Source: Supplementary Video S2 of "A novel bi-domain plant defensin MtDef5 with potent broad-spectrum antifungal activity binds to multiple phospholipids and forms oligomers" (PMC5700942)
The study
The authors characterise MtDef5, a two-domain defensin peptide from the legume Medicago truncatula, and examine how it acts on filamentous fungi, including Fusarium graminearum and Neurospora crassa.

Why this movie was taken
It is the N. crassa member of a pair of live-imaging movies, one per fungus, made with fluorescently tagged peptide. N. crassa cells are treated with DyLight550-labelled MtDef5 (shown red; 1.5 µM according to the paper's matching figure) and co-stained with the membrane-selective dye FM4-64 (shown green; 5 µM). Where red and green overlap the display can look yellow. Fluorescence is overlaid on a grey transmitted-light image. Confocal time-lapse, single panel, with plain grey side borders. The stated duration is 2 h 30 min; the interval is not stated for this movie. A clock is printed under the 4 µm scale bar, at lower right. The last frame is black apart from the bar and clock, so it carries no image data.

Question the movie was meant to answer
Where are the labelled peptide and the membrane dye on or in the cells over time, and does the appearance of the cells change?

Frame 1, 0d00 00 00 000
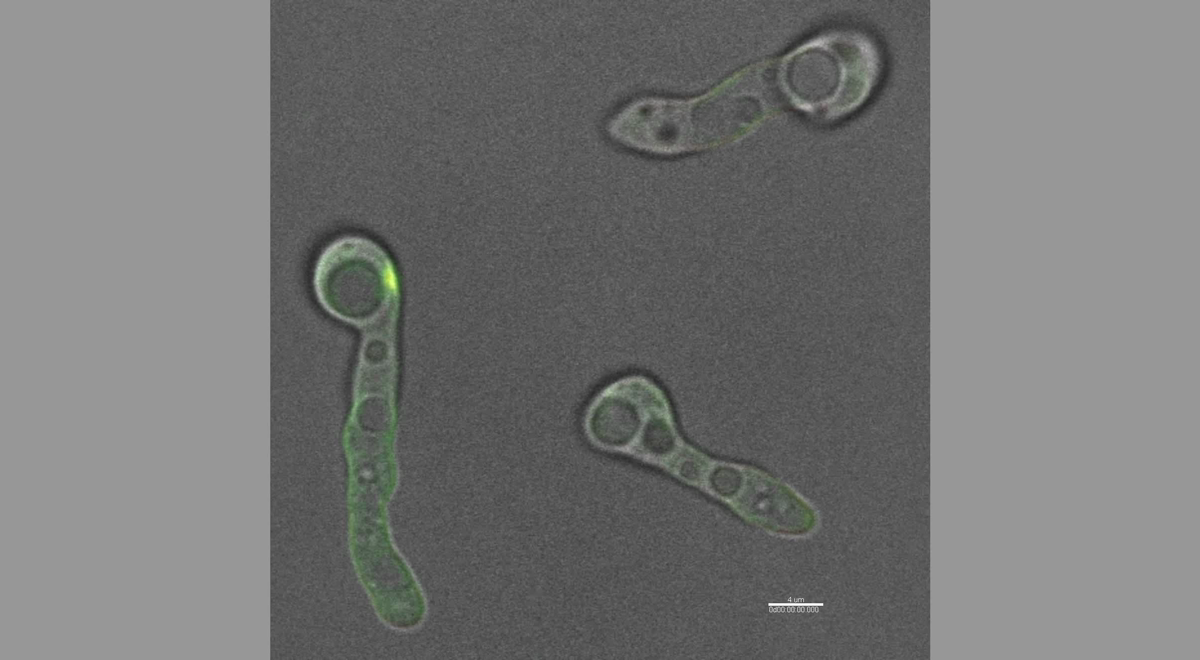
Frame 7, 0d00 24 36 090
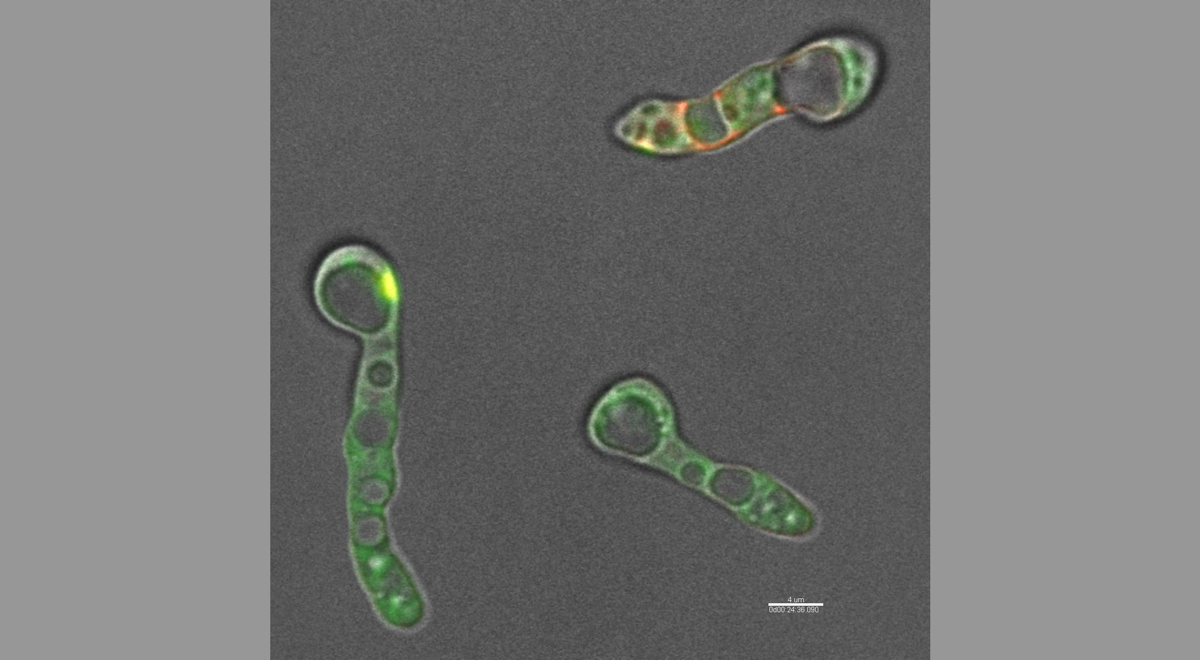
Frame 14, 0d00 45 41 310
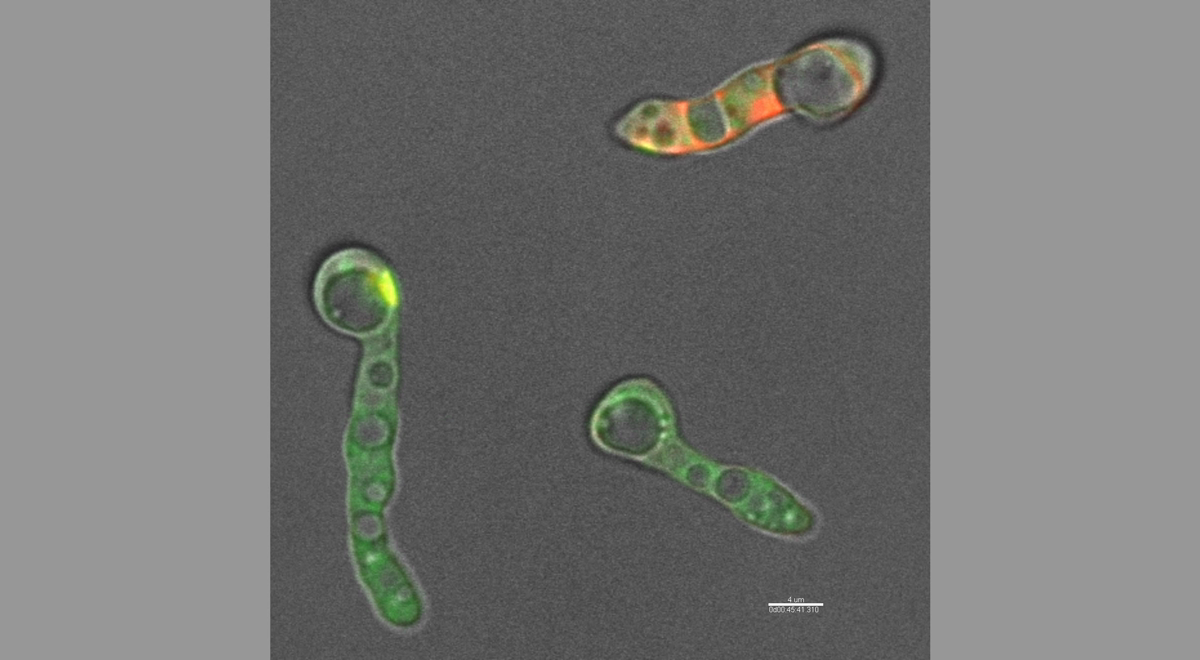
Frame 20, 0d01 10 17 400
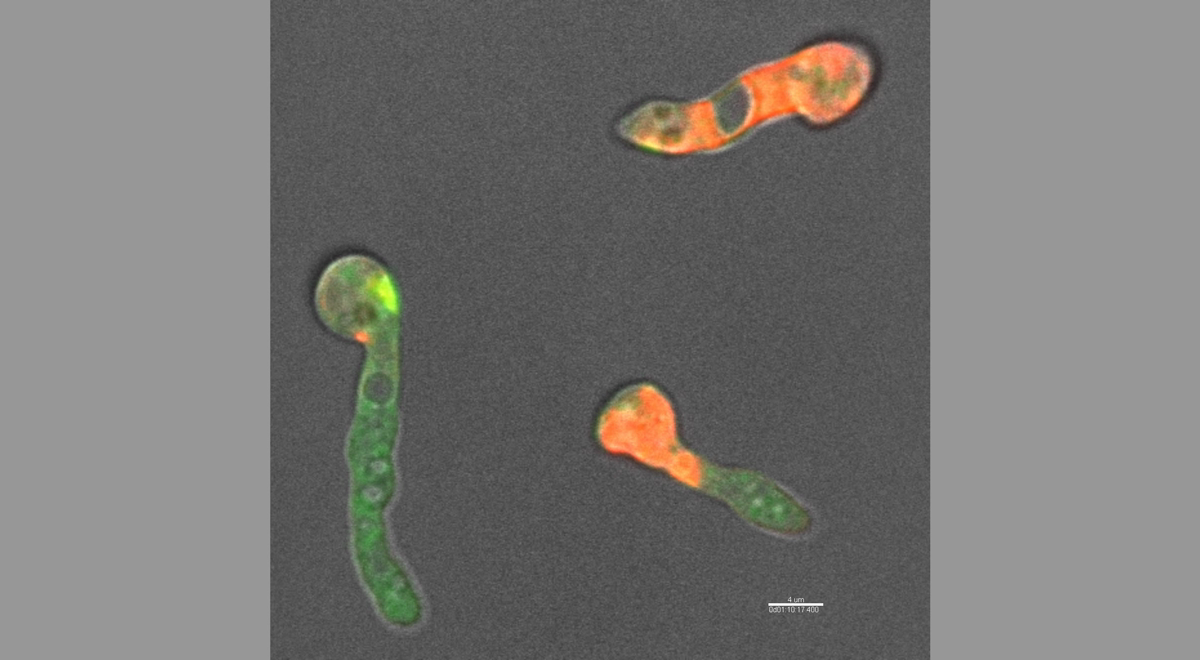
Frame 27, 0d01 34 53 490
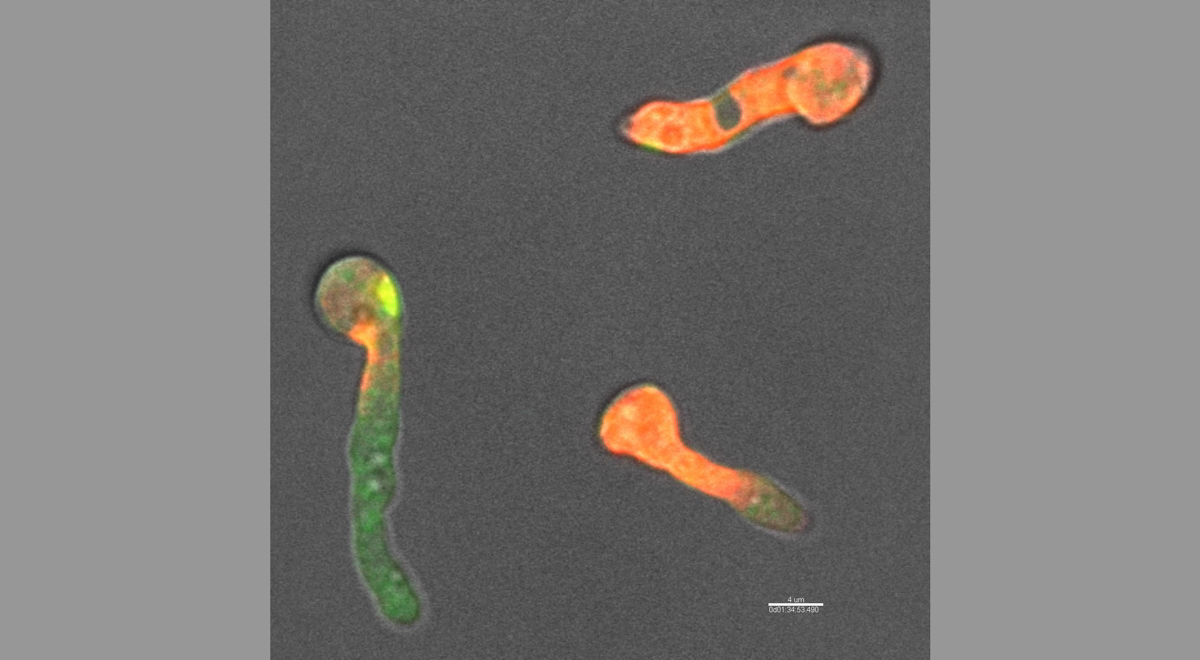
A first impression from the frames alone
Conidial vacuoles collapse almost together in cells with very different peptide loads. Seen: the large conidial vacuole is still present in all three germlings at about 46 min. It is gone in the first-invaded and shortest germlings by frame 15, and in the longest by frame 18. The first-invaded cell had carried internal MtDef5 for about 40 min, while the other two showed almost none. If internal dose set the time of collapse, the cells should have failed far apart. Inference: the timing may follow a shared exposure, such as surface-bound peptide, FM4-64 load, accumulated light dose or a change in the medium, with visible entry being a separate process. Coincidence among three cells remains possible.

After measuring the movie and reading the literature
Three spores' vacuoles burst almost together
In one field of Neurospora germlings given a tagged antifungal peptide, the big spore vacuole was lost in 3 of 3 cells within at most 14 minutes although one germling had carried far more peptide for about 40 minutes; timing is scattered in a companion movie and nothing here shows that the cells share a clock.

The tests that would name a cause (dye-only, light-only, unlabelled peptide, many germlings) cannot be run on this material; every movie contains peptide. What follows concerns three cells in one field.

Each Neurospora germling has a large vacuole in its conidium. In 3 of 3 it is present at 45:41; it is gone at 52:43 in the top and right cells and at 59:45 in the left. Frames repeat and two time points are missing, so each loss is known only to 7 min and the spread is at most 14 min. Refocusing or a field-wide disturbance is unlikely: the background is steady, the left conidium is unchanged while its neighbours burst, and each cell's outline shrinks about 4-6% at its own step.

Loads differed. The top cell had red peptide in its tube from about 7 min. Just before the bursts the signal around the conidial vacuole was 28.9 in the top cell and 6-7 in the others, partly dye bleed. A simple internal threshold fits poorly, because the top conidium stayed above the others' burst level for about 20 min without bursting, and one vacuole in its red tube survived. Three measurements go the other way: the low cells were rising, some peptide was inside both by the burst image, and the most loaded cell was in the first pair to burst.

Bulk flooding came clearly after the burst in 1 of 3 cells (right), gradually in the left, and in the same interval in the top.

The inference of a shared clock is weak. Lags with an assumed SD of 10-20 min would give this spread 13-42% of the time; with SD 30 it would be 6%. The pattern was picked after looking. In the other N. crassa movie five followed cells range from about 21-27 min to no loss by 132 min in two. In F. graminearum with FM4-64, losses are also spread out.

The paper reports vacuole enlargement and burst after entry and just before lysis. Figure 4B shows two of these cells and omits the first-invaded one; I found no between-cell timing. The vacuole is already implicated in related peptides' action.

Conclusion: the observation is real for 3 of 3 cells; burst time here did not track visible bulk peptide; a shared trigger is possible but untested, and chance among cells exposed together remains open. The useful residue is vacuole first, bulk peptide second, in one conidium, which needs scoring in many germlings.

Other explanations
1. Shared light or FM4-64 dose (about 15%). For: all cells share the scan; both fluorophores are excited at 550 nm; S4, without FM4-64, is not synchronous. Against: S1 has FM4-64 and 550 nm excitation and its losses are spread out, though in another fungus; Methods say laser exposure was kept minimal. Controls cannot be run here.
2. Internal peptide reaching a threshold (about 15%). For: slow rise in both low cells before burst, peptide above bleed at the burst image, the most loaded cell among the first pair, and vacuoles that may have kept tube peptide from the top conidium. Against: the top ring passed R-B 10 at 25 min and held 20-29 from 28 min yet burst at 46-53 min, while the right ring burst at 6-9 and the left at 8-13; one red-surrounded tube vacuole never burst.
3. Medium disturbance or refocus (about 3%). Against: steady background; left cell unchanged at 52:43.
4. Apparent loss from out-of-plane movement (about 2%). Against: loss is permanent, FM4-64 signal fills the former vacuole and area steps down.

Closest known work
Nearest: PMC5700942 (source, opened): same vacuole enlargement and burst in the same experiment. Left as new: only that 3 of 3 conidia in one field burst within 14 min despite unequal loads, and that in 1 of 3 the burst clearly came before bulk flooding.
PMC3549957 (PAF26 in N. crassa and others; opened, passages shown were the abstract): transport of peptide from vacuole to cytoplasm coincides with cell death; differs because there peptide first accumulates in the vacuole.
PMC5872323 (NaD1 in Candida; opened, vacuole passages): cites vacuolar expansion under histatin 5 as secondary to toxicity, and says MtDef4 most likely targets the N. crassa vacuole; no between-cell timing in those passages.
PMC8623074 (Nile Blue analogue in yeast; not opened, abstract only): a membrane dye can kill through vacuole permeabilization, relevant to the dye rival.
PMC11637438 (NCR13; opened): no match for 'vacuol'.

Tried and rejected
Automatic vacuole area from the FM4-64-dark region was erratic (right 0-3627 px; left falling 3117 to 981 although the vacuole is plainly present), so enlargement is by eye only and is not confirmed by measurement. A Laplacian focus measure fell 1.45 to 1.32 over the bursts; I attribute this to lost vacuole edges, since background and the unburst cell did not change, but it does not by itself exclude a small focus change. The left conidium's bright edge patch (x>375) was excluded from red values. Merged, display-scaled video cannot give absolute peptide amounts. Searches for FM4-64 photodamage in hyphae and burst-before-permeabilization in fungi found no direct match.

